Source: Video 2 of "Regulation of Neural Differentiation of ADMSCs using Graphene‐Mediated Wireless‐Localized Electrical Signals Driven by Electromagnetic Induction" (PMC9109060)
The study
The authors culture adipose-derived mesenchymal stem cells (ADMSCs) on graphene film backed with PDMS, a silicone polymer, and spin a permanent magnet above the dish (about 300 rpm, 10 min twice a day, up to 15 days). The moving field is meant to induce small currents in the graphene without wires. No neural-inducing factors are added. They test whether this affects the cells' fate.

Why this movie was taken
It is part of a functional test using the neurotransmitters GABA and dopamine; this file is the dopamine one. Live cells treated with the rotating magnet (from the text, on graphene) are loaded with Fluo-3 (green, brighter when intracellular calcium rises) and filmed by laser scanning confocal microscopy, single channel. Dopamine solution is dripped in by syringe during the experiment; the moment of addition is not marked in the frames seen. The methods give 0.5 to 7.5 frames per second; the rate for this file, its total duration and the scale are not stated.

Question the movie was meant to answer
Does calcium fluorescence in the treated cells change when dopamine is added, and if so in which cells, when and for how long?

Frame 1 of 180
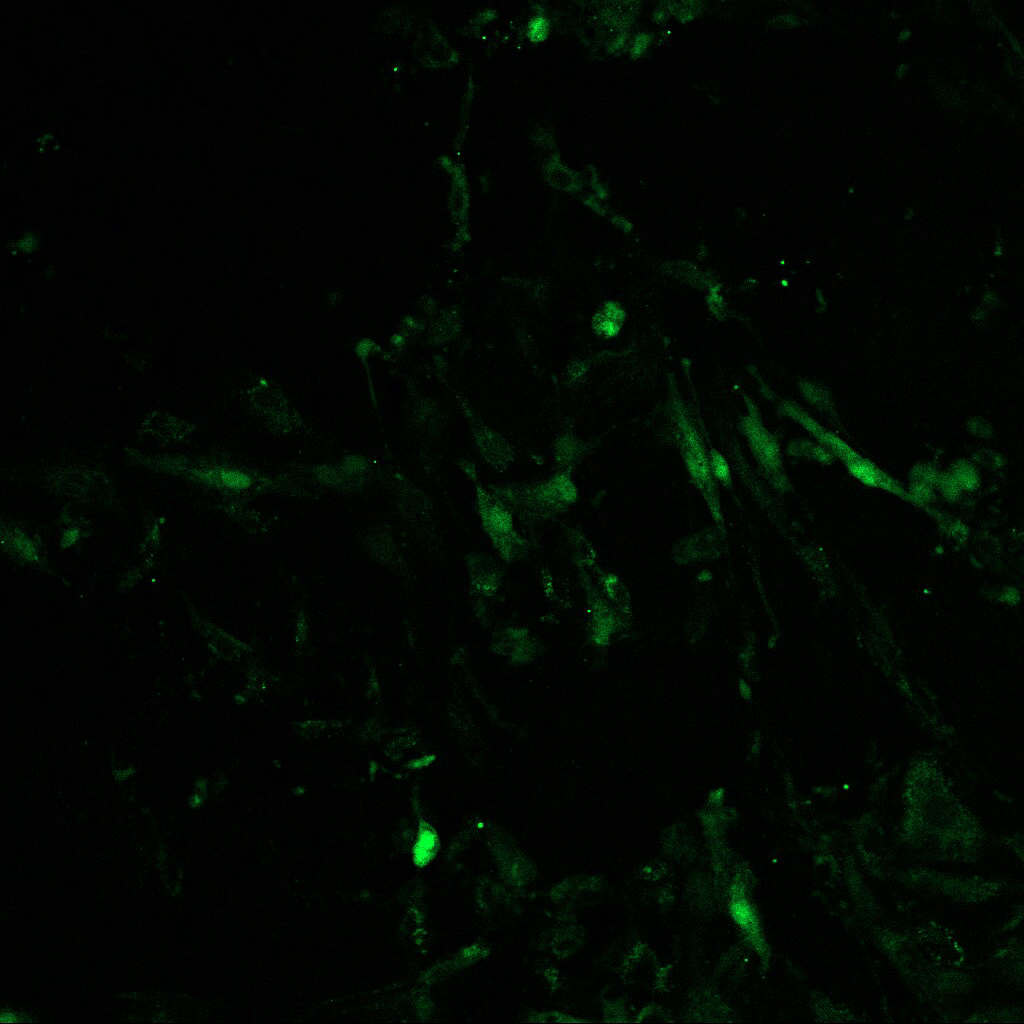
These are adipose-derived mesenchymal stem cells after magnet treatment, and the test is whether dopamine can raise their cytosolic calcium. Resting cells generally keep it near 100 nM by pumping calcium out and into the ER. In other cells, dopamine receptors, which are G-protein coupled, can raise it through phospholipase C and IP3-driven ER release, or through cAMP/PKA acting on calcium channels; Gi-coupled receptors may give little or no rise. Undifferentiated stem cells can also show calcium transients, so a response alone would not prove neuronal identity.

The population is mixed. Several cells are slender and bipolar, drawing out long, thin processes, some lying roughly parallel; others are broad and faint, and a few are rounded or clustered. The elongated shape fits a neuron-like change but also ordinary spindle-shaped stem cells.

Most cells show weak Fluo-3 signal, consistent with low resting calcium. The spindle cells are brightest at the swollen cell body, where the cell is thickest, and a few compact cells stand out strongly. Those could hold more calcium, be stressed, or simply have loaded more dye, since Fluo-3 is not ratiometric. Grainy signal in some cells probably reflects dye trapped in organelles. One frame cannot show activity, so each cell must serve as its own baseline.

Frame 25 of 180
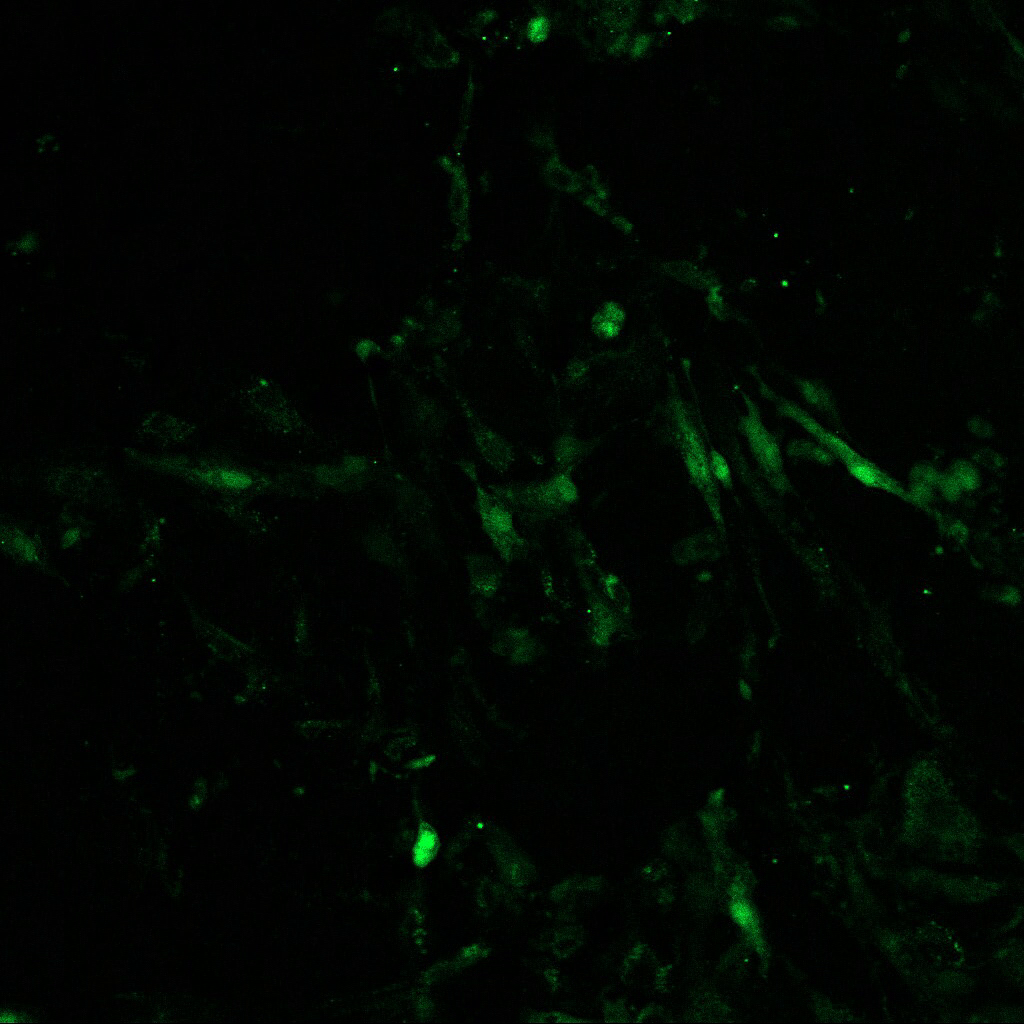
One small cell has begun to raise its calcium while the rest stay quiet. It lies alongside the long spindle cell, and its Fluo-3 signal climbs by about a quarter in small steps from the first scans. Its spindle neighbour changes by only a few per cent, so the rise is the cell's own. Such a ramp could be slow ER release or calcium entry through leak or store-operated channels; no wave passes to other cells.

Most other cells lose about 5% of their signal, which fits bleaching or dye leakage over balanced calcium pumping. The compact bright cells also stay bright, so heavy loading, thickness or sustained high calcium all remain possible.

A dark, unstained body drifts across one thin process and stops against the rounded swelling at its tip. The process seems cut where the body lies over it, which is a covering effect rather than a break.

Each scan is held for six frames, so this interval holds only four scan steps, about 0.5 to 8 s if the stated rates refer to scans. With no jolt to the cells, dopamine's arrival cannot be placed, and the rise may be spontaneous.

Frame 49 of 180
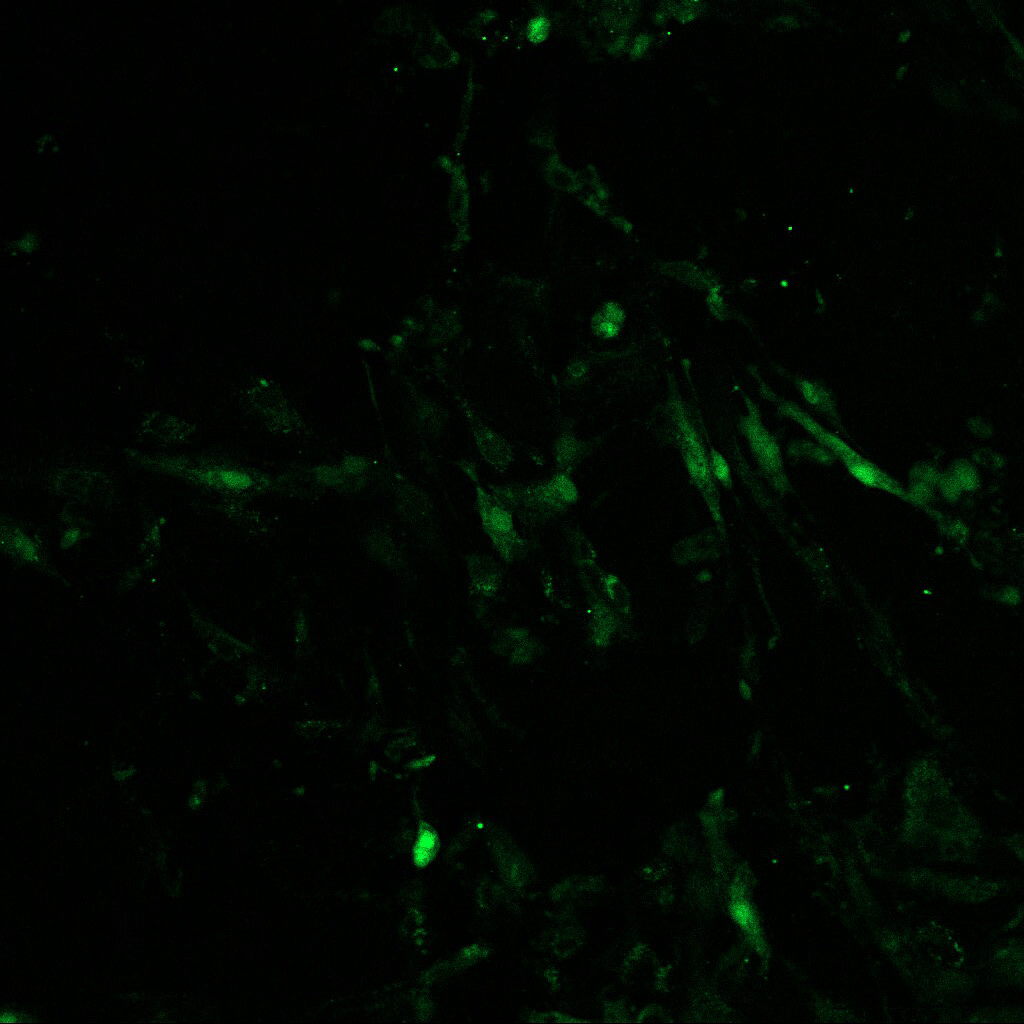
The small cell beside the long spindle cell is now in a clear calcium rise: its Fluo-3 signal reaches about 1.7 times its starting level, climbing fastest in this interval. The cell body, its processes and probably the nucleus brighten together, and the core rises most. The outline stays in place and the touching spindle cell does not follow, so calcium release or entry in this one cell explains it better than a focus change. The slow ramp resembles the slow onset described for spontaneous peaks in adipose stem cells (PMC4999807), but a dopamine response in a single cell is not excluded.

A second, broad faint cell at the edge of the field brightens by over a third within about two scans at the end of the interval. It is far from the first, and nothing spreads between them. The other spindle, broad and compact cells only dim by a few per cent.

The rounded swelling at the process tip loses half its signal once the dark body sits against it, while the process itself reappears intact. Covering or displacement is therefore likelier than a calcium fall.

The cells show no shared stimulus in these first eight scan steps, about 1 to 16 s.

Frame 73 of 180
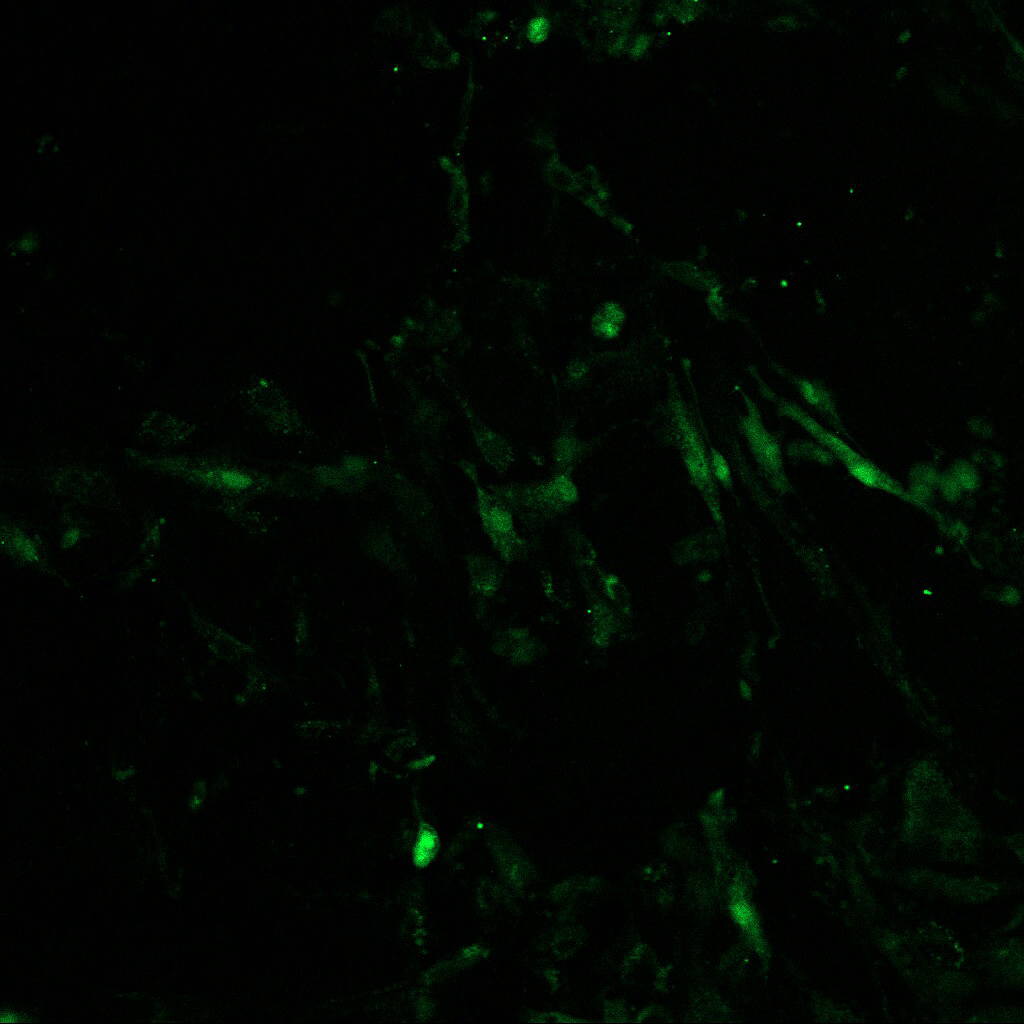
The small cell beside the long spindle cell reaches its calcium peak, about 1.9 times its starting Fluo-3 signal, and flattens there. Calcium entering its cytosol is probably now matched by pumping into the ER and out of the cell. The signal stays inside this cell: the spindle cell it touches does not rise, which argues against strong coupling through gap junctions or a released messenger.

The faint cell at the field edge has passed its own maximum and is starting down. Its rise was faster and smaller, so the two cells are not following one common time course. Elsewhere the spindle, broad and compact cells lose about another 5% of signal together, as bleaching or dye leakage would produce.

The rounded swelling at the process tip falls to about a quarter of its first brightness and leaves a small remnant. The process beside it is continuous again up to a slightly bent tip. This is not calcium signalling; the dark body has probably covered or pushed the swelling.

Twelve scan steps have passed, about 1.6 to 24 s. Two separate cells have responded to something, but the cells are not jolted and nothing marks dopamine's arrival.

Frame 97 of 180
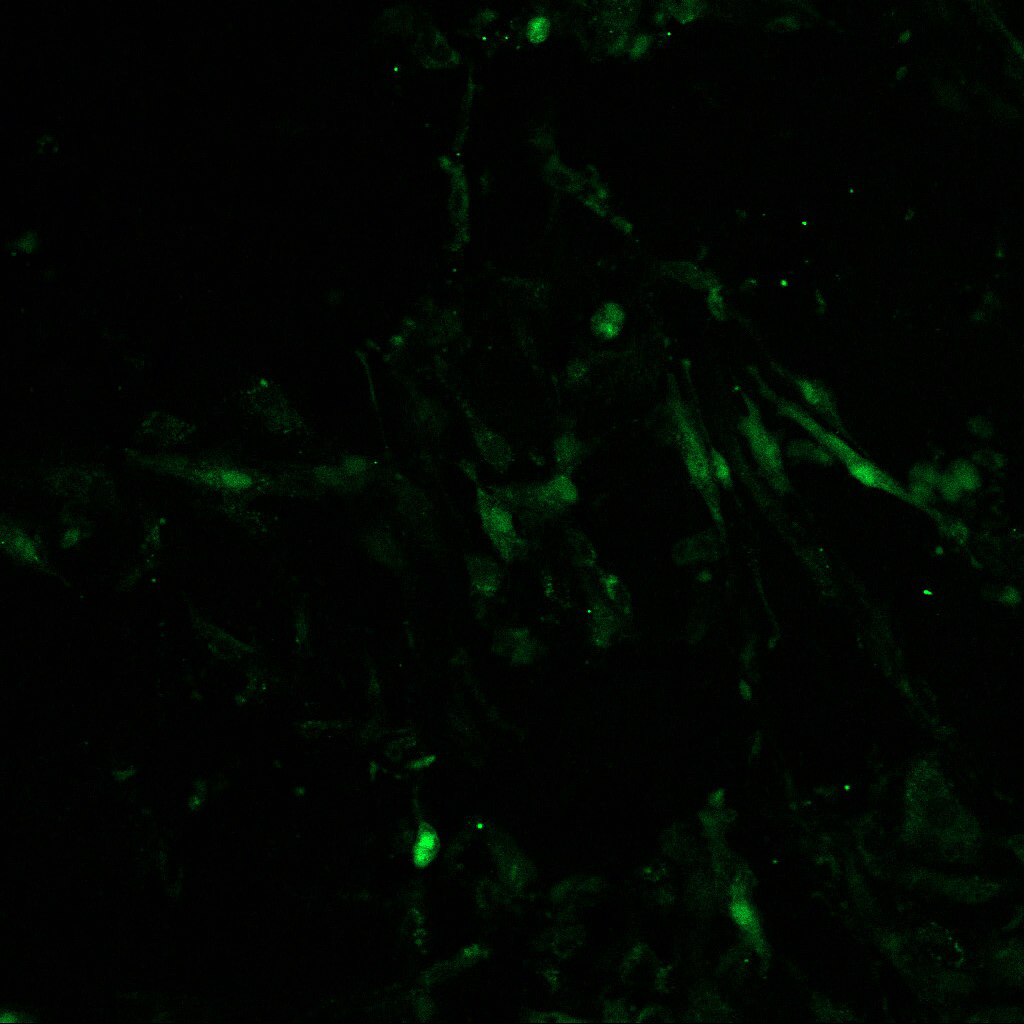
The small cell beside the long spindle cell holds its calcium high on a broad plateau and only just begins to come down, from about 1.9 to 1.8 times its starting Fluo-3 signal. A plateau this long, several scans, suggests continued entry or release against active pumping rather than one brief pulse. The edge cell meanwhile falls back to about its first level.

The compact cell pressed against another spindle cell now dims faster than the population, having kept pace with it earlier. A real fall in calcium, dye loss or movement out of the focal plane could all do this; its spindle neighbour also fades, though less.

The remaining cells show no onset and keep dimming gradually, as bleaching or dye leakage would. Inhibitory, Gi-coupled dopamine receptors could lower calcium entry, but Fluo-3 is already dim at resting calcium, so a modest fall would be hard to detect here.

The cells are neither displaced nor jointly activated after 16 scan steps, about 2 to 32 s. Dopamine's arrival still cannot be placed, so the two isolated rises cannot be tied to it.

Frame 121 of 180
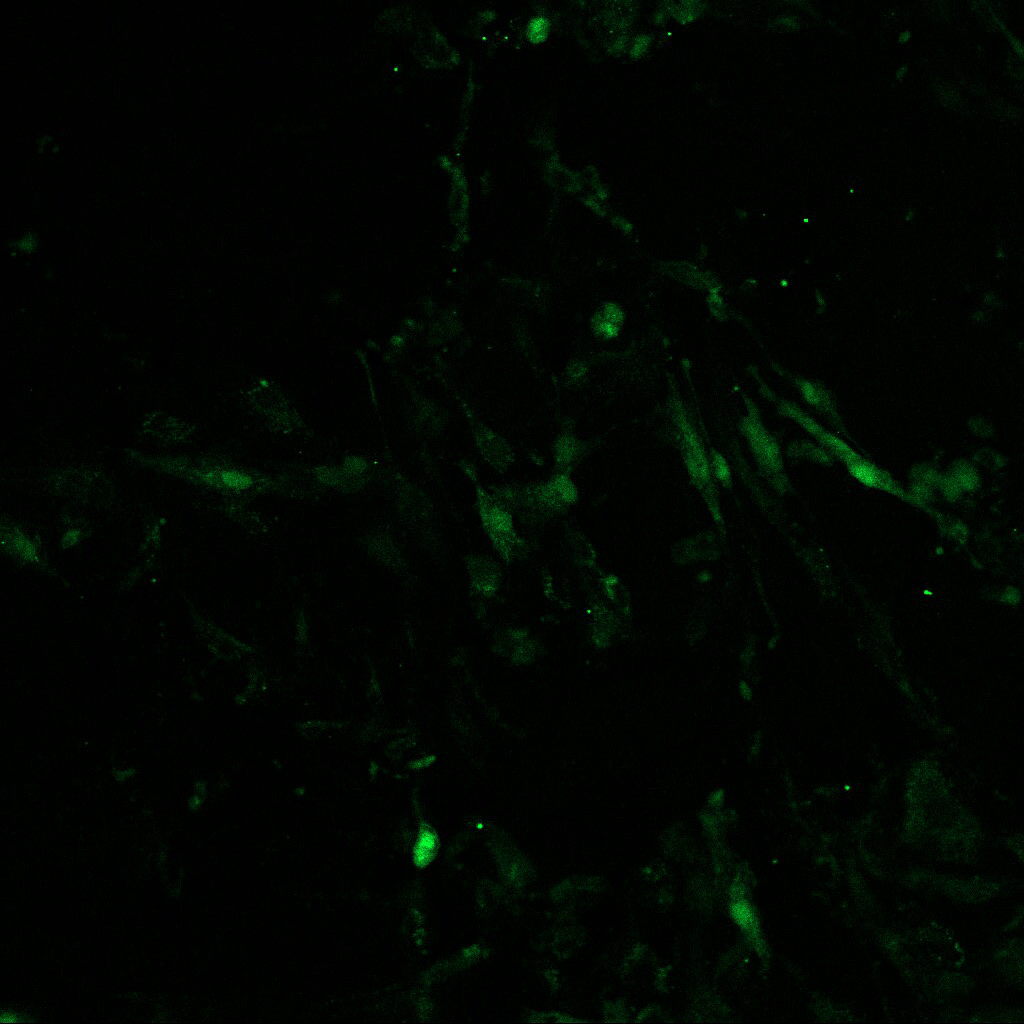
The small cell beside the long spindle cell is recovering: its Fluo-3 signal falls from about 1.8 to 1.6 times the starting level, with its shape unchanged. Calcium is probably being pumped back into the ER and out across the membrane faster than it enters. The fall is steeper than the bleaching of other cells, so it is at least partly a true recovery. The edge cell has dropped further and is nearing the population's level.

No new cell joins in. The parallel spindle cells and compact bright cells lose a few per cent more, and the compact cell beside one spindle keeps dimming faster than most.

The cells hold their shape and roughly three quarters of their starting signal. Their membranes are therefore probably largely intact, and nothing suggests a sudden calcium flood from injury. The transient shows that at least one cell can raise and clear calcium. For the silent majority, a positive control such as ATP, which raises calcium in human adipose stem cells (PMC6298923), would show whether they can respond.

After 20 scan steps, about 3 to 40 s, spontaneous rhythms remain possible: in adipose stem cells they recur about 82 s apart on average, with wide variation (PMC4999807).

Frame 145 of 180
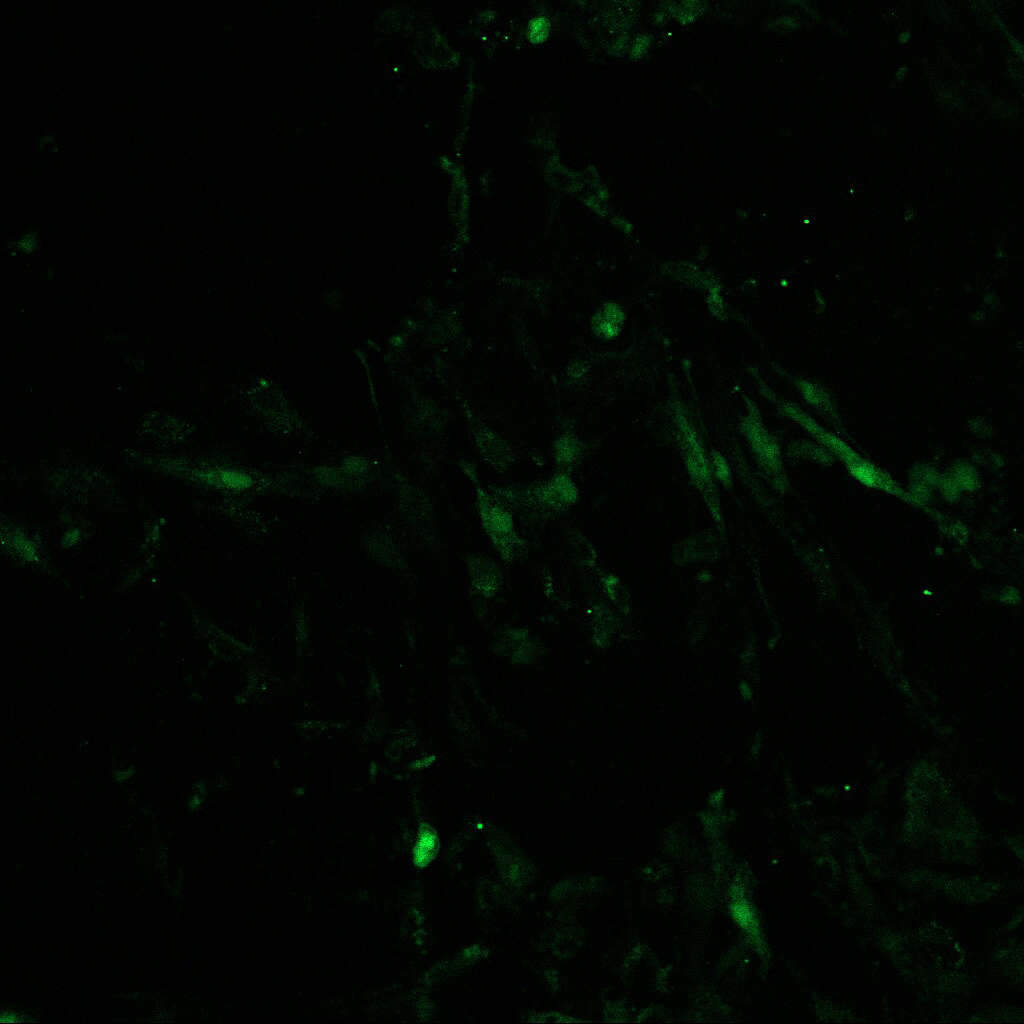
The small cell beside the long spindle cell continues to clear its calcium, its Fluo-3 signal now about 1.4 times the starting level. The descent is as gradual as the climb was. A slow, nearly symmetrical rise and fall suits sustained entry and pumping better than the brief spike of a firing neuron. The edge cell has now returned to about the population's level, completing its smaller transient.

A round cell joined by a short neck to the bright cell of the central group begins to move the other way, about 15% above its start while most cells are nearly 30% below. Its bright neighbour dims, so this is local, but the change is small and a focus shift could contribute.

The compact cell against one spindle falls to little more than half its starting signal, faster than bleaching of its neighbours. The lobed round cell and the bright compact cells fade with the population.

In other cells, receptor-driven release usually begins within seconds to tens of seconds of agonist reaching the membrane. After 24 scan steps, about 3 to 48 s, no such joint response has appeared; only five scan steps remain.

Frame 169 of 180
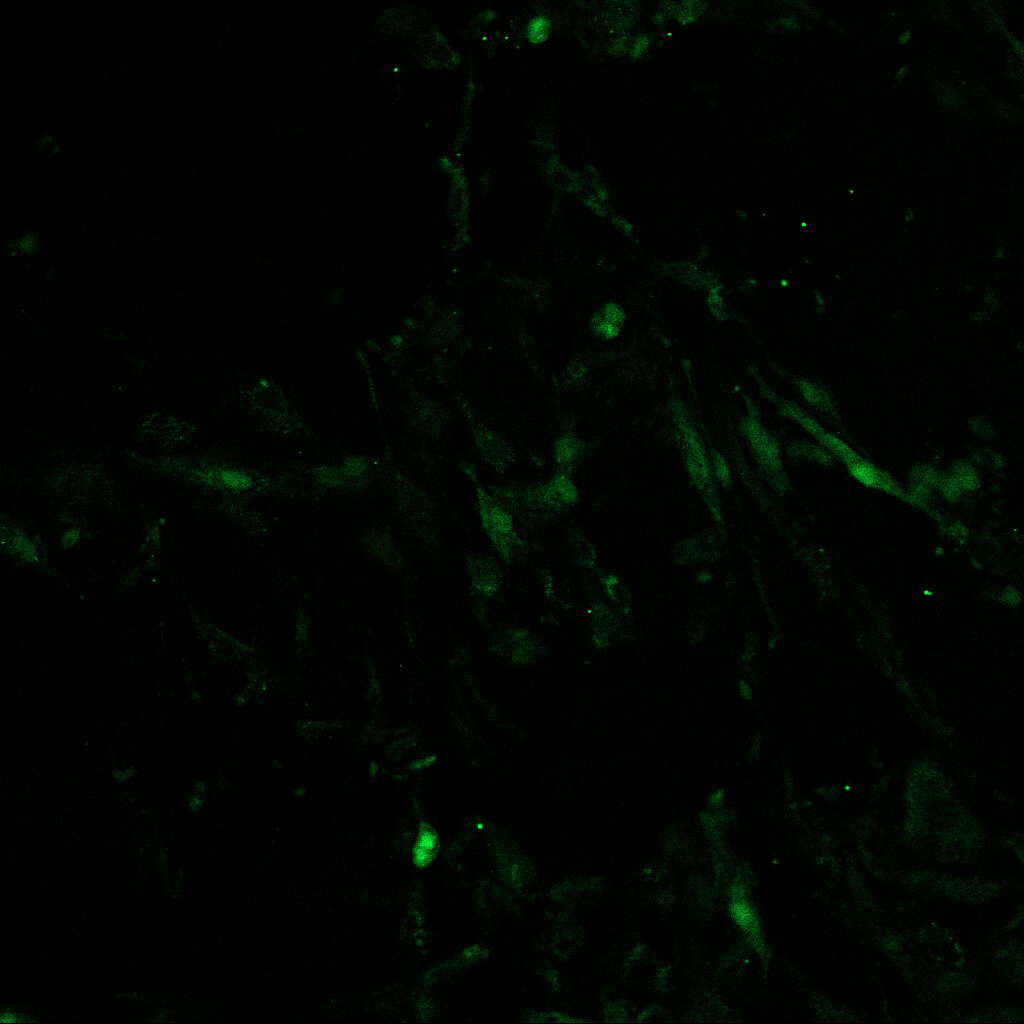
The small cell beside the long spindle cell is near the end of its transient, its Fluo-3 signal about 1.2 times the starting level. Because most cells have lost about 30% by bleaching or leakage, it is still high relative to them and its calcium may not be fully back to rest.

The round cell attached to the bright cell of the central group creeps up to about 1.2 times its start while its neighbour dims. The compact cell beside one spindle drops to less than half. Opposite trends in separate places argue against a dose of agonist acting on the whole field at once. They could be cell-specific calcium changes or small local shifts in focus.

The remaining spindle, broad and lobed cells fade slowly with no onset. The chain of faint cells above the spindles also dims evenly and keeps its outline.

Only one scan step remains after these 28, about 4 to 56 s. If dopamine arrived earlier, most treated cells show no detectable calcium rise to it. They may lack dopamine receptors, or their receptors may act mainly through cAMP, which this dye would not report. Silence would not rule out dopamine receptors or a neuron-like fate.

